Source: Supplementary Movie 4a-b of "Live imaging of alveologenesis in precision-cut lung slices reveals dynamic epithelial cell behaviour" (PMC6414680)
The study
The authors cut 300 µm living slices from agarose-inflated lungs of C57BL/6 mice, keep them in culture and film them by widefield time-lapse microscopy, to study what epithelial cells do while alveoli form after birth.

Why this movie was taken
It is part of a comparison of epithelial cell motility at four ages (postnatal day 3, day 7, day 14 and adult); this file holds the two oldest. Left panel (A): P14. Right panel (B): adult. Slices are untreated. Green is a FITC-conjugated antibody to EpCAM, a surface protein of epithelial cells; no nuclear channel is shown. The letter 'a' marks alveolar airspaces. The paper's 2D movies generally show the best-focused single plane of a z-stack, after deconvolution. One image every 15 min for 8 h, played at 10 frames per second according to the label; no running clock. Scale bars 50 µm.

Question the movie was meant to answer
How much, if at all, do EpCAM-labelled cells change position over 8 h in P14 and in adult lung slices, and do the two ages differ?

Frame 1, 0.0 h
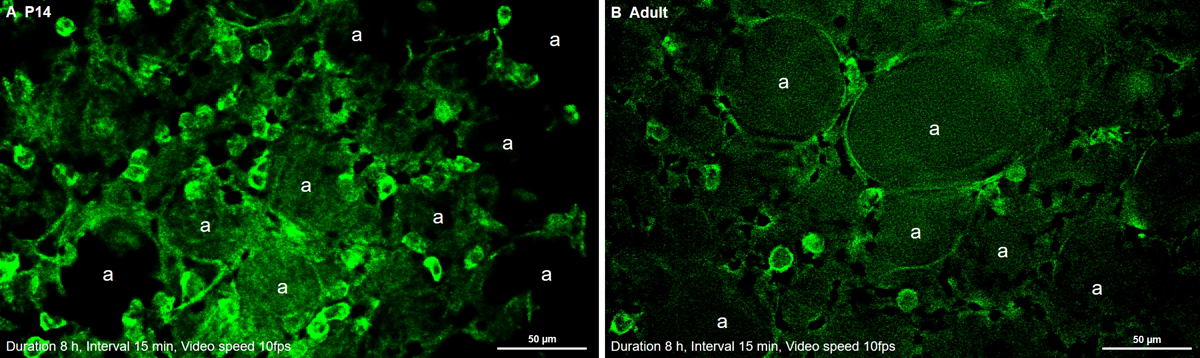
These are alveolar walls kept alive in slices. Each wall is a thin sheet of epithelium over capillaries and stroma: flat type I cells spread across most of the gas-exchange surface, while compact type II cells, often seated at wall junctions, make surfactant and act as progenitors. EpCAM sits on epithelial surfaces, especially lateral membranes, so the antibody outlines cells. In mice, classical septation runs from about P4 to P21 (PMC7272747), so P14 tissue is late in that phase and adult walls are mature. The movie asks whether epithelial cells still change position at these ages.

At P14, many EpCAM-bright cells about 10–14 µm across, singly or in small clusters, line the walls around the airspaces; their rounded outlines with dark interiors suggest type II cells, which in adult mouse lung carry more EpCAM than type I cells (PMC5545863), though no second marker confirms this. Thin labelled strands between them are probably type I cells or walls cut edge-on, and the unlabelled round gaps may be capillaries or stromal cells. In the adult, large, smooth-edged airspaces, the biggest roughly 100 by 70 µm, are bounded by slender walls with fewer bright cells, several at junctions. Haze within airspaces is probably out-of-focus wall or unbound antibody. One frame cannot show motility; these positions are the baseline.

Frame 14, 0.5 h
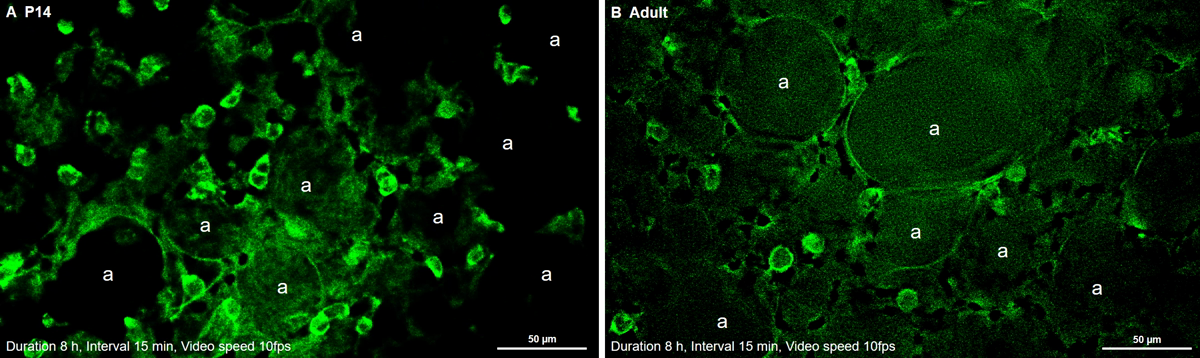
The P14 epithelium does not travel in its first hour: five images have played, 15 min apart, so this stretch covers 1.0 h of culture. The septa keep their layout. The paired EpCAM-outlined cells beside the central airspaces stay side by side at the same wall, and the thin strands bordering the airspaces stay anchored, so attachments between cells and walls appear to hold.

The tissue still looks different, mostly in the last 15 min, when haze drops, walls seem to thin and many weakly labelled cells fade across the whole slice at once. Cells would not leave together that fast. A lower overall background would push the weakest label out of sight, and a shift in depth or a different chosen plane could add to it. Sectioning at another depth could also explain a wedge-shaped cell in a wall junction becoming a rounded outline, and a compact cell on an airspace rim becoming irregular, though a local change in shape cannot be excluded for either.

The adult panel repeats a single image here, so its stillness says nothing yet about mature walls, and the ages cannot be compared.

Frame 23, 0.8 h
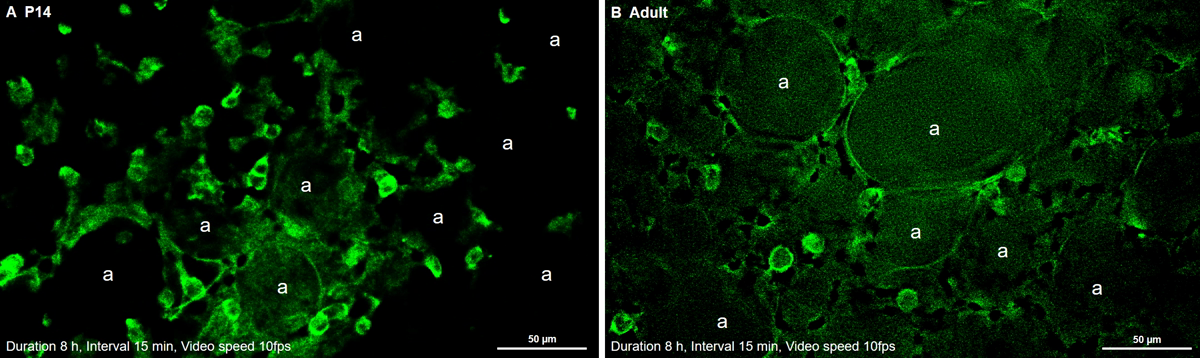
The P14 epithelium holds its arrangement from 1.0 to 1.75 h, with no followed cell changing neighbours or leaving its wall. The two joined cells between the central airspaces keep their bright shared EpCAM border, but the lower cell pales along its outer edge, so its profile is becoming less complete. It could be flattening or losing antibody there, or the plane may be passing nearer its end. The cells below the lower airspace stay seated beside its rim. Contacts between cells and with the matrix probably hold them, although these frames do not test adhesion, and slow creep of a micron or two would be missed.

A cell by the airspaces on the far side seems to change more: its broad, wedge-like profile fades and shrinks to a small patch. It could be retracting, but labelling weakens across much of the slice at the same time, so a lower background or a slightly different depth is more likely.

The adult panel still repeats its first image and adds no evidence about displacement.

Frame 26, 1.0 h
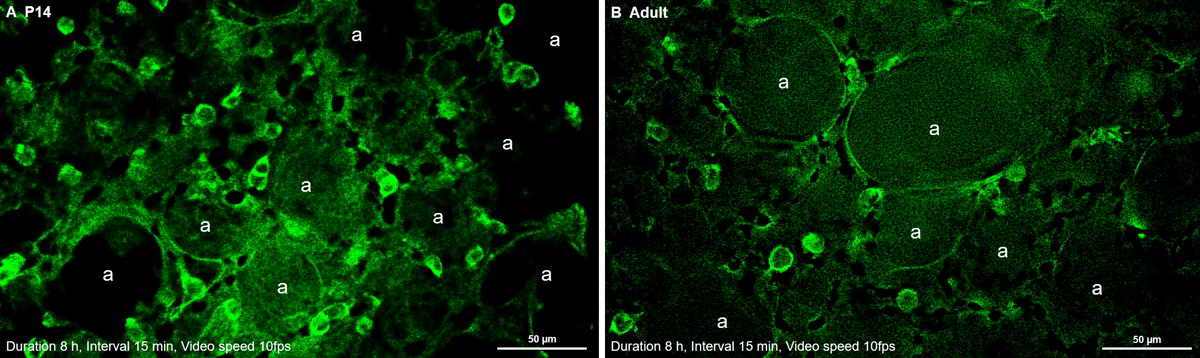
The P14 epithelium is still holding its arrangement 15 min later, at 2.0 h. The two joined cells keep their shared EpCAM border, and the bright cell across the same airspace stays on its wall, with any displacement well under a cell width.

What returns is the tissue around them: labelled walls and haze reappear across the whole slice, including a broad strand by the far-side airspaces where a profile had shrunk to a patch. A uniform rise in background accounts for most of this, lifting weak walls back into view, and a small change of depth may add the rest. Either way, the recovery makes the earlier idea of a retracting cell unlikely. Rounded cells now clearer near the upper airspaces probably became visible the same way, rather than migrating in.

Sharp unlabelled ovals, some about 7 by 15 µm, now stand out in the labelled walls, including one beneath the bright cell. They may be capillaries or EpCAM-negative stromal cells; their sudden clarity need not mean that they formed or moved.

The adult panel is the same repeated image, so the ages cannot yet be compared.

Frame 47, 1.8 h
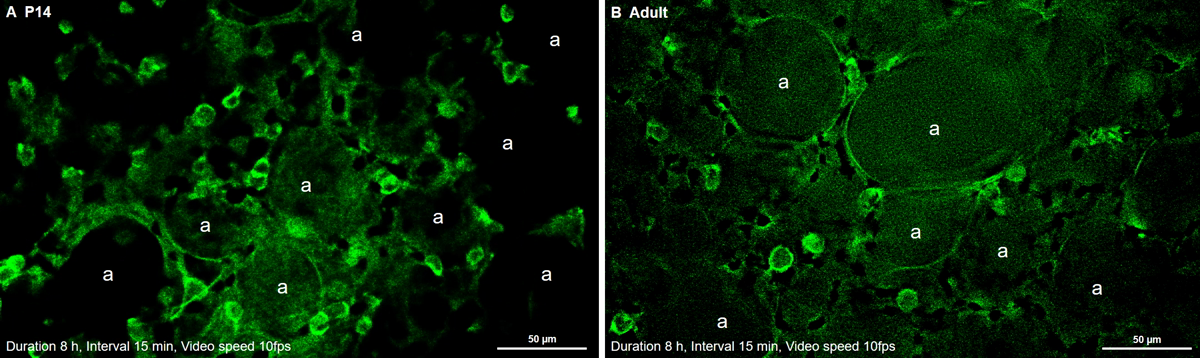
The P14 epithelium keeps its arrangement from 2.0 to 3.75 h. The two joined cells still share a bright EpCAM border, although the lower cell's outer edge stays faint, and the wedge-shaped cell at the wall junction below them regains a triangular body with thin strands running along neighbouring walls. It looked rounded at 1.0 h, so that change was probably a different optical section through a stationary cell, though a cell that rounds and then re-spreads would look alike.

The unlabelled oval beneath the joined cells also stays in place, though its apparent outline varies. This fits a lasting wall component, such as a capillary or stromal cell, better than a transient gap.

From about 2.75 h, weakly labelled walls fade steadily across the slice, and the far-side strand shrinks to a patch again. The brightest cells dim gradually too, as bleaching or loss of surface antibody would produce; a background or depth change could add to it. The strand's earlier recovery makes retraction or loss of cells less likely.

The adult panel still repeats one image, so only P14 is being tested for migration here.

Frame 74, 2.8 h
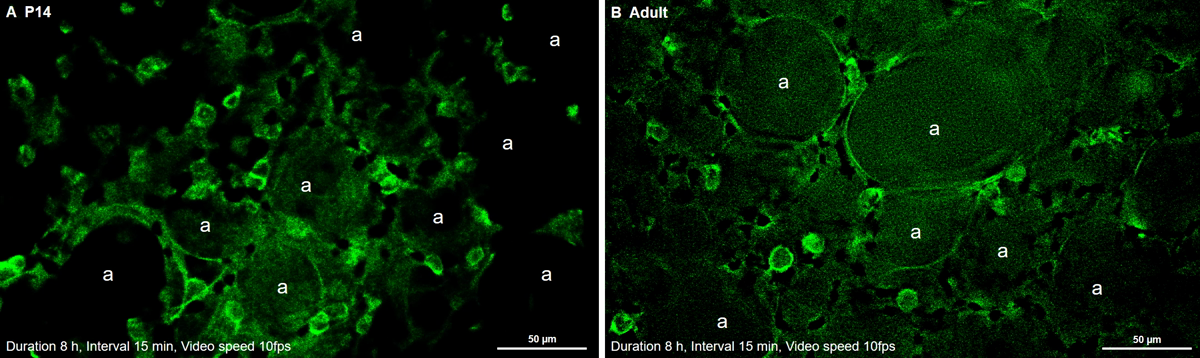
The P14 epithelium still does not migrate between 3.75 and 6.0 h, but some cell profiles are changing in place. In the joined pair, the shared EpCAM border tilts and shifts about 1.5 µm toward the lower cell, mostly after 5.0 h. The upper cell's profile lengthens into a rounded triangle with its tip toward the adjoining wall strand, while the lower cell's outline stays faint and shortens. Across the same airspace, the bright cell gains labelled area along its upper side at about 5 to 5.5 h, without its body moving along the wall.

The border shift builds up over several images and the changes differ from cell to cell, so local remodelling is possible: one cell could expand against its neighbour while the pair stays attached to the wall. A slow drift in depth, bringing in another section of the same two cells, remains just as plausible in a single plane. Small unlabelled gaps that become clearer in the septum between the central airspaces fit that too.

The adult panel still repeats one image, so no comparison between the ages is possible yet.

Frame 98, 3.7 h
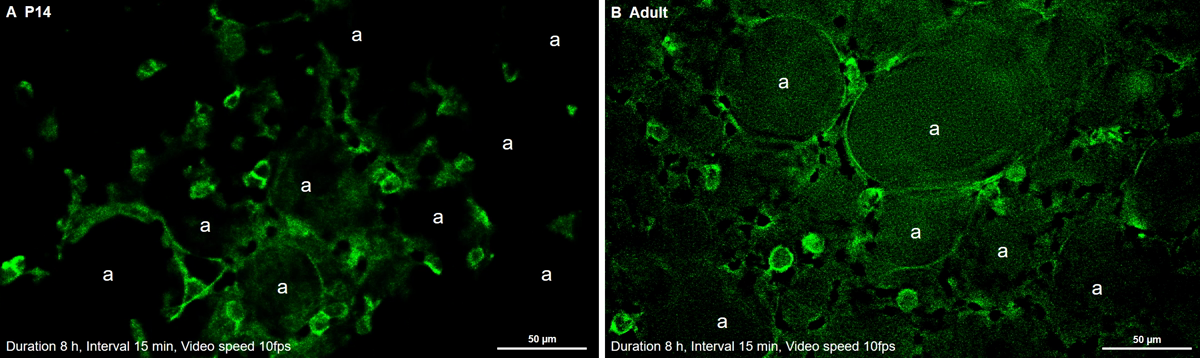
The P14 epithelium reaches the end of its 8 h record still in place. From 6.0 to 8.0 h the joined pair keeps its shared EpCAM border, now tilted, with the upper cell a clear oval and the lower one reduced to an incomplete outline. The angular cell at the wall junction keeps its thin connections with neighbouring walls, and unlabelled ovals nearby persist, as lasting capillaries or stromal cells would. About 40 profiles that could be followed through all 8 h ended a median of 1.2 µm from where they began, far less than a cell width.

The bright cell across the airspace appears at the end as a rounded outline with a dark interior, and its extra label along the upper side has faded. That reversal favours a different optical section through a stationary cell, though a small shape change remains possible.

Wall label drops at 7.0 h and again at 8.0 h, and the upper of two cells beside the joined pair nearly disappears. The brightest cells have also dimmed gradually, so bleaching or antibody loss probably contributes, alongside background or depth changes.

The adult panel has not advanced, so its movement is still untested.

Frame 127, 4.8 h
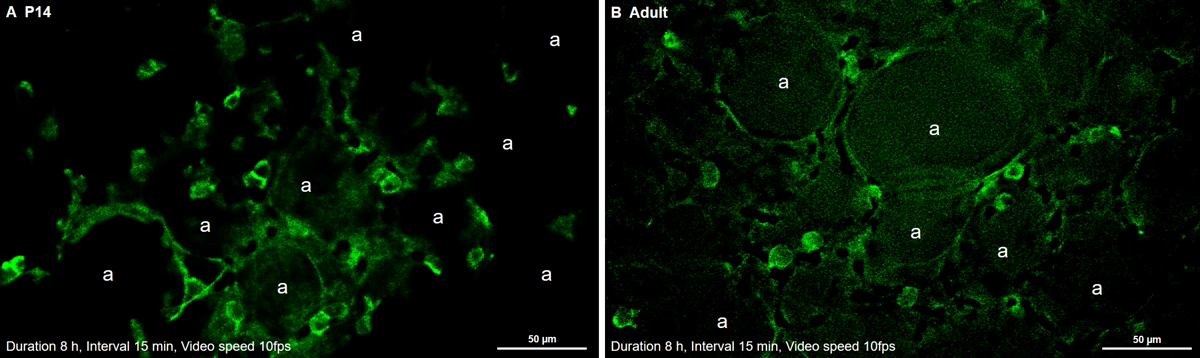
The adult epithelium now begins its own record, and in its first 2 h no cell leaves its wall. The slice settles by about 1.5 µm as a block in the first hour, while the plane cuts its walls differently. Between the first images, the thin wall beneath the largest airspace turns from one crisp EpCAM-labelled line into several faint bands, as a curved sheet would when sectioned more obliquely. Cells at its junctions and the dark, unlabelled spaces in the septum keep their places.

Several rounded adult cells, probably type II, change profile at their seats. The junction cell goes from a filled disc to a ring within 15 min, a lower cell goes from a bright ring to a filled disc, and an irregular patch below the junction cell becomes a partly open outline. Opposite changes in stationary cells fit a shift in depth better than remodelling.

Label rises across the slice in the first 15 min and falls after about 1 h, probably from changes in depth or background, with bleaching adding to the fall. P14 repeats its final, 8 h image here, so its stillness is not evidence.

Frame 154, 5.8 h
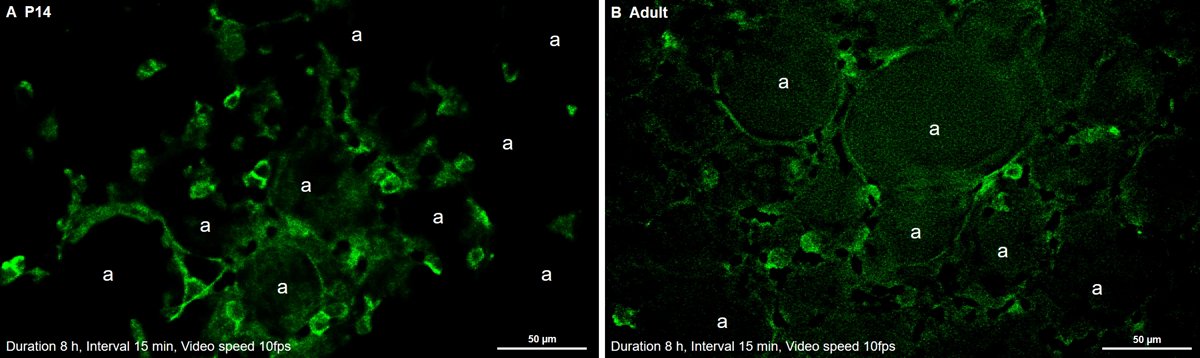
The adult epithelium stays seated on its walls from 2.0 to 4.25 h while some cell profiles weaken in place. The isolated round cell low in the slice, probably type II, dims by 3.25 h, returns as a clear disc at 3.75 h and is a faint outline by 4.25 h. Another, left of the small airspace below the largest one, becomes smaller and patchier. Extrusion or death could remove a cell, but neither drifts or breaks away, and the first cell's brief return favours a plane that moves in and out of it. The upper rim of the largest airspace stays about as bright as before, so the loss is not equal everywhere; bleaching alone would not explain it.

The septum between the two upper airspaces keeps its elongated unlabelled spaces, flanked by EpCAM-labelled lines. This is the layout expected of a mature wall, where septa carry a single central capillary layer (PMC7272747), and its persistence suggests a stable wall.

P14 is still its repeated 8 h image and says nothing further about immobility.

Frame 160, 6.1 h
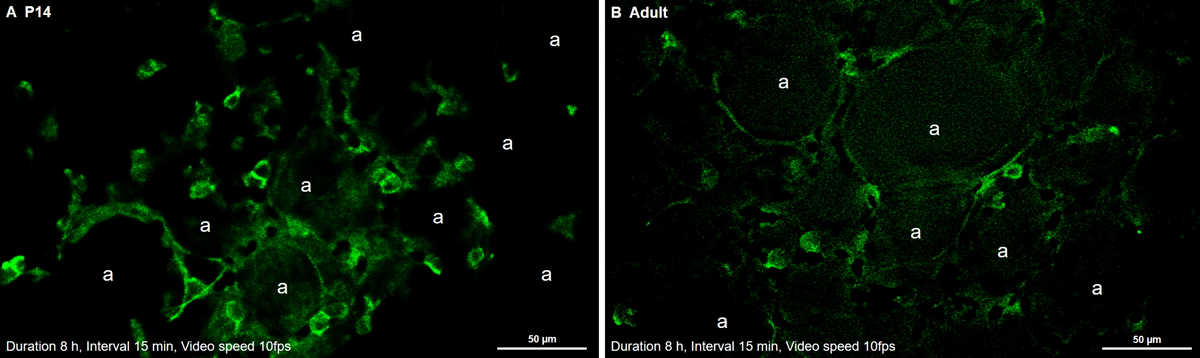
The adult epithelium stays attached along its septa from 4.25 to 4.75 h while label falls across the whole slice, mostly in the last 15 min. The junction cell at the lower end of the septum keeps its position and the dark space against it, and the ring-shaped cell at the opposite junction stays at its wall. The isolated round cell low in the slice drops to almost nothing. The dimming includes the haze inside the airspaces, where there are no cells in focus, so it need not mean that cells are losing EpCAM. A lower background or a small depth shift is likely, with bleaching possibly adding to it. A faint second line just inside the lower rim of the largest airspace also fits a curved wall cut at a new level.

The elongated unlabelled spaces in the septum keep their shape and order even as the flanking epithelial lines weaken, which supports the reading of a stable capillary-containing wall.

P14 remains its repeated final image and adds no evidence about motility.

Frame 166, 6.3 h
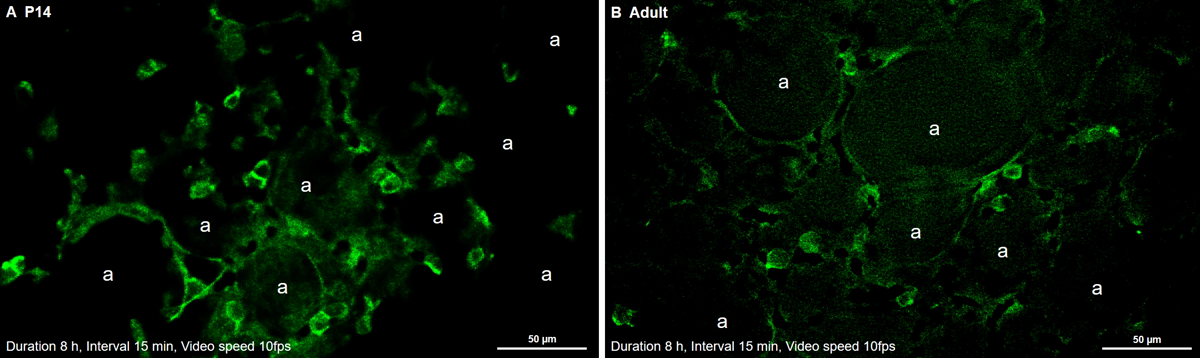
The adult epithelium keeps its arrangement from 4.75 to 5.25 h while label rises and falls across the whole slice. Walls, airspace haze and the contrast of unlabelled gaps all increase at 5.0 h, then drop back by 5.25 h. Real loss and replacement of surface EpCAM would not reverse this fast everywhere at once, and bleaching does not reverse, so the dimming at 4.75 h was probably mostly a change of background or focal plane.

The isolated round cell low in the slice, nearly invisible at 4.75 h, returns at the same spot as a smaller, irregular outline with a bright patch. That argues against death or extrusion; arrival by migration is unlikely, since no cell is seen crossing to that spot.

In the far wall of the airspace below the ring-shaped junction cell, two unlabelled gaps join into one slit about 15 µm long. A capillary seen along its length at a new depth, or one changing its path or width, would both look like this.

The septum's two epithelial lines sharpen again around the same elongated spaces, and its junction cells stay seated. P14 is still its repeated last image.

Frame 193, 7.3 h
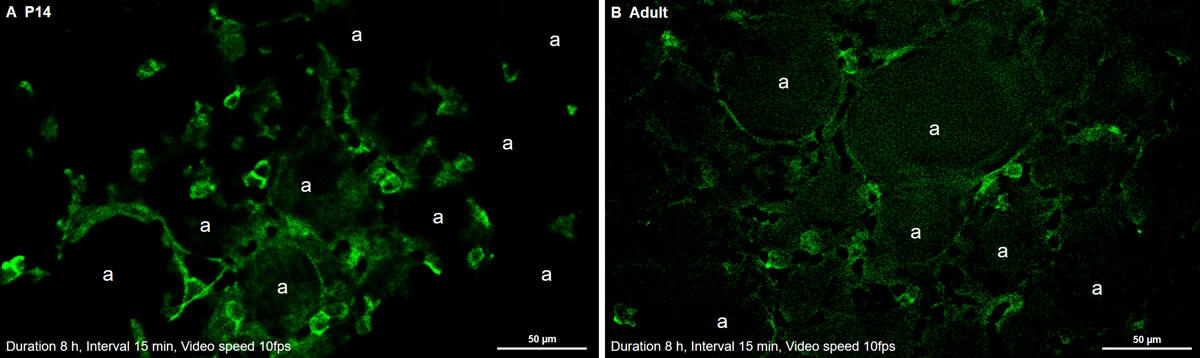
The adult epithelium still holds its place from 5.25 to 7.5 h while two small cells change profile where they sit. The cell low in the slice alternates between a filled disc (6.0 and 6.5 h) and a small patch (6.25 and 7.0 h) with its centre fixed. Such quick reversals support a stationary cell passing in and out of the plane, not one dying or arriving.

The cell just below the septum's ring-shaped junction cell also switches between an open arc and a compact, irregular patch, most compact at about 6.75 h, while that close neighbour keeps its ring. Local rounding or blebbing is possible, but a cell at a slightly different height could also be sectioned nearer its edge.

The elongated unlabelled slit in the wall below these two cells keeps its shape and its labelled border, so it is a lasting feature at this depth. From about 6.75 h, a round unlabelled gap becomes distinct along the thin wall between the two lower airspaces, probably a capillary or stromal cell coming into focus rather than a new opening.

P14 is still its repeated 8 h image and adds no motility evidence.

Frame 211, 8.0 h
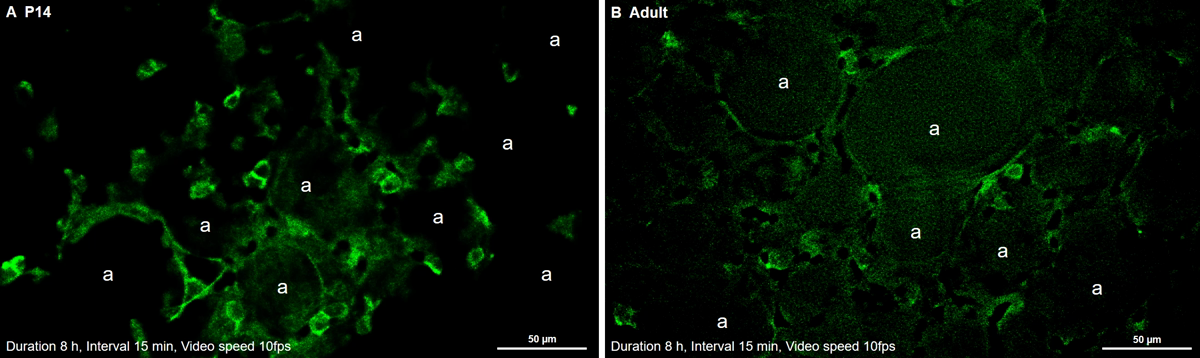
The adult epithelium ends its record still seated on its walls, with only its finest profiles changing. Between 7.5 and 8.0 h, the cluster of labelled outlines on the wall bordering the lower central airspace fades and shifts slightly, and the unlabelled oval beneath it narrows into a slanted slit. A neighbouring rounded cell, probably type II, goes from a filled disc toward a crescent. A capillary or cell could deform like this, but the airspace's opposite thin wall weakens too, so a new optical section is likelier. The junction cell keeps its place against its dark space, and the septum keeps its elongated gaps. After the 8 h image, the adult panel simply repeats it, as P14 has done since its own 8 h image.

Adult and P14 have therefore each shown a full 8 h, one after the other, and can be compared. Neither age shows cells travelling along or between walls: followed profiles ended a median of about 1.2 µm from their start in both. That fits epithelium anchored in largely finished septa, but single-plane viewing leaves small, slow or vertical differences between the ages unresolved.

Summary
Alveolar walls are thin epithelium wrapped around capillaries and stroma. Junctions and matrix adhesion are expected to hold the cells in place, although adhesion was not tested here.

The two ages play one after the other, each as 33 images 15 min apart, so each has a full 8 h. P14 runs first while the adult holds its opening image; the adult then runs while P14 holds its last. Times below are hours within each slice.

At P14, the joined pair of rounded cells, probably type II, stayed together for 8 h and the bright cell across the airspace stayed on its wall. Walls and weak profiles faded, returned at 2.0 h and faded again, mostly as background or depth changed; the brightest cells dimmed more steadily, as bleaching or antibody loss would produce.

In the adult, the slice settled by about 1.5 µm in the first hour and one wall went from a crisp line to several bands. Cells then changed profile at their seats, often reversibly. Septal spaces and junction cells kept their places to 8.0 h.

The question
EpCAM-labelled cells barely changed position at either age. Profiles that could be followed for the full 8 h ended a median of about 1.2 µm from their start after removing whole-slice drift (42 at P14, 28 in the adult). Nine in ten moved less than 3 µm and none beyond about 5 µm, under half a cell width. I saw no cell travel along or between walls.

The ages show no clear difference. P14's few largest displacements exceed the adult's, but some come from profiles that changed section. The study's companion movie of younger slices, followed the same way, gave medians of 1.6 µm at P3 and 2.2 µm at P7, with several profiles beyond 5 µm. In P3 slices labelled alike, 12% of cells moved 5–11 µm in 13 h (PMC7658195). One slice per age, a single plane and fading label mean small, rare or vertical movements would be missed.

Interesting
1. The shared border of the P14 pair shifts 2–3 µm toward the lower cell over 8 h, while the upper profile lengthens and the lower one loses its outer edge. One cell may expand against its neighbour without migrating. Confidence: high for the border shift, low for remodelling, because a depth change could do the same. Test: 3D membrane imaging with and without a myosin inhibitor.

2. Elongated unlabelled spaces persist for 8 h in the adult septum between two EpCAM lines, suggesting a capillary layer between epithelia. In another adult wall, two gaps become one slit about 15 µm long by 5.0 h and it stays. Confidence: moderate for capillaries, low for a real change in shape. Test: endothelial label in z-stacks.

3. An isolated adult cell nearly vanishes at 4.75 h and returns at the same spot by 5.0 h, then alternates between disc and patch. Moving in and out of the plane is likeliest; blebbing or injury would be the alternative. Confidence: moderate. Test: full z-stacks with a live/dead dye and surfactant protein C.

